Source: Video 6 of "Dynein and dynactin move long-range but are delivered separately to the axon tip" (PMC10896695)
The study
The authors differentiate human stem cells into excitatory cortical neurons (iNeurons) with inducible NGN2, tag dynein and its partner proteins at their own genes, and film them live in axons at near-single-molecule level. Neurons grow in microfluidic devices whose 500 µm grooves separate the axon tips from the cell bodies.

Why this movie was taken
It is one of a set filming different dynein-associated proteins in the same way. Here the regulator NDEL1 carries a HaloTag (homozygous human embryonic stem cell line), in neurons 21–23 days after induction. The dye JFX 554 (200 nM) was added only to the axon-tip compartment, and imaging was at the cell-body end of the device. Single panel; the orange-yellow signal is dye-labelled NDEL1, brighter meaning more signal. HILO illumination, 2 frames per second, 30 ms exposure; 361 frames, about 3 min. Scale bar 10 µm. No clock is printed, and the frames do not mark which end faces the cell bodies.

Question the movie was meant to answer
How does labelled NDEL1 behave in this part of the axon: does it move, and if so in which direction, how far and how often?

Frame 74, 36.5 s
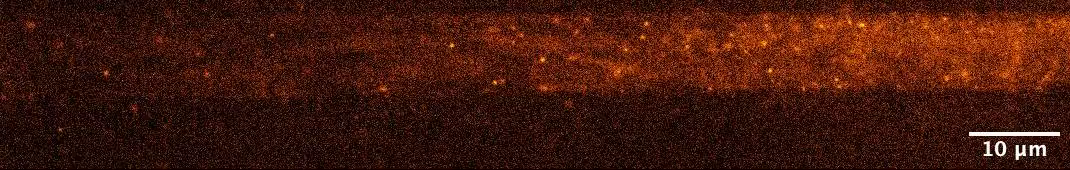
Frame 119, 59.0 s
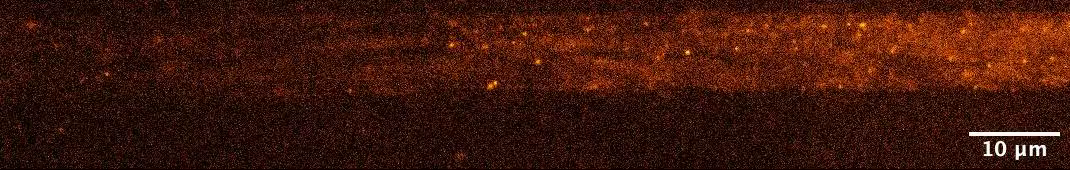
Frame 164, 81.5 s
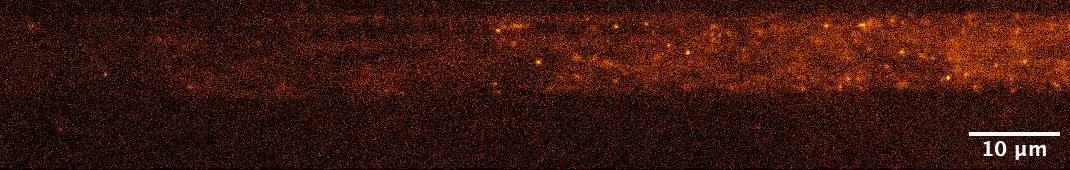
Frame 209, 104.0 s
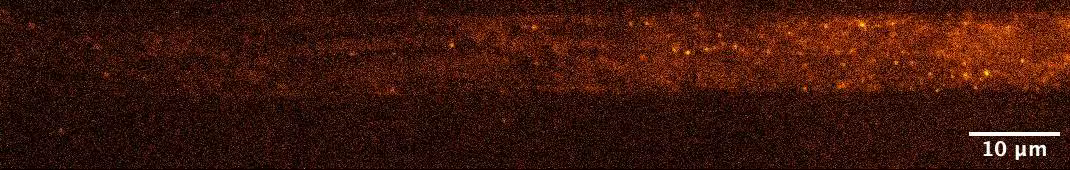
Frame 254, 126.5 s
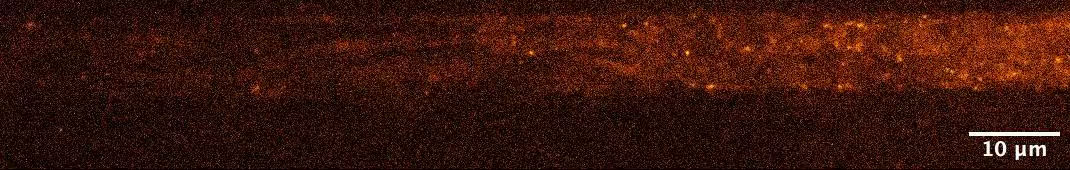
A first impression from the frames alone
One NDEL1 particle runs about 70 µm in 30 s, including a near-stop. Seen: a bright spot follows one line at roughly 2.4 to 2.8 µm/s, nearly stops at 79 to 83.5 s, then resumes the same way. Positions read again at 61.5, 66.5, 72 and 77 s give a consistent steady pace. Known: NDEL1 is usually described as helping dynein complexes assemble, and the related Nde1 is mostly lost from moving complexes in purified systems. Inference: in axons NDEL1 can stay with a moving motor or cargo far beyond initiation, through LIS1 or on the cargo itself. The particle was probably labelled at the tip, so the direction is probably retrograde, but the field does not mark the cell-body side.

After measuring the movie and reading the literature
A labelled NDEL1 particle travels 70 µm retrogradely
One labelled NDEL1 particle runs about 70 µm along a bundle of human axons in 30 s, slowing briefly without a sustained stop; this is the result the movie was made to show, and this very run is already in the paper's Figure 4A kymograph.

Untested first: no motor, LIS1 or cargo channel and no dynein inhibitor is available, so what NDEL1 is riding on is inference. This is also one long run in the only retrograde NDEL1 movie supplied.

The run itself is real. A bright spot follows the lower edge of the bundle leftward, covering 69.3 µm between frames 124 and 183 at a mean of 2.35 µm/s. The same path at twelve other times gives only background. In a blind scan it is the strongest moving event, above anything rightward or in shuffled frames. Stationary spots hold still, so drift is excluded.

The 'near-stop' is overstated. The particle slows to about 0.8 µm/s for 2 s and 1.4 µm/s for 3.5 s, then regains 2.7 µm/s. At most one or two of the half-second steps in the whole run meet the paper's pause limit. Two measurements weaken the claim of one unbroken particle: it is undetected in frames 167-168, and its signal drops and only partly returns. Constant height and matching speed on either side still favour one particle.

The simplest biology is retrograde transport of a small fast cargo bearing NDEL1 labelled at the tip. The authors' Fig. 4A marks leftward as retrograde for this field. All three other retrograde movies, of dynein, dynactin and LIS1, show long leftward runs. The anterograde NDEL1 movie is not a clean contrast, because my scan finds events both ways there. Dye-filled endosomes are unlikely, since the untagged control showed no tracks, but I had no control movie.

None of this is new. The abstract states that NDEL1 moves long distances. Fig. 4 plots its frequency and speed, and Fig. S2 its arrival time and pausing. Eleven landmarks place the Fig. 4A NDEL1 kymograph on this movie to about one figure pixel, and the predicted path of this run lies on a line drawn there. The contrast with purified Nde1, a paralog, is also in print: fewer than 10% of moving complexes carried it, although about half kept it just after initiation when Lis1 was present.

What remains is one NDEL1 run length, a quantity plotted only for dynein, and one slow-down with recovery. It is a confirmed example of the paper's stated result, and I score it low.

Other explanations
Several particles joined into one track (about 5%). For: frames 167-168 below threshold, signal drop. Against: constant y, matching speed on either side, one clear spot in nearly all other frames.

Free dye or untagged material in an endosome (about 5%). For: the speed suits fast cargos. Against: the untagged control kymograph shows no moving tracks at 500 nM dye (Fig. S1F) and the text reports no fluorescence. The control is displayed with the dynein line and no control movie is supplied, so I could not test it in pixels.

Anterograde run (about 2%). For: the frames mark no cell-body side. Against: the Fig. 4A arrow for this field.

Noise or drift (<1%). Against: time-shift and shuffle nulls.

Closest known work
PMC10896695 (opened): the source; same protein, movie, run and conclusion. Left as new: only this particle's run length and one slow-down.

PMC10632352 (opened, passages): purified Nde1. Fewer than 10% of moving dynein-dynactin-BicDR1 complexes carried Nde1; followed through initiation with Lis1 present, about half comigrated. Differs: paralog, in vitro, no axon.

PMC9025594 (opened, passages): NDEL1 knockdown disturbs retrograde mitochondria, not acidic organelles, in rat DRG axons. The passages read concern function, not NDEL1's own movement.

PMC4976208, PMC10511499, PMC10248797 (abstracts in search results only): LIS1-NudE force response under load; Ndel1 recruits LIS1; Ndel1 disfavours complex assembly.

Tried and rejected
Stop at frames 164-168: tracker lock on a stationary spot. NDEL1 loss after the slow-down: signal partly recovers, so focus or illumination is likelier. Greedy tracker: lost the run at frame 148, replaced by dynamic programming and per-frame maxima. V8 as a clean opposite-direction control: my first version leaned on this; the scan shows both directions and a high false-positive floor, so I no longer use it. The first directional scan had weak separation below its top events; replaced by a check with a shuffle null.

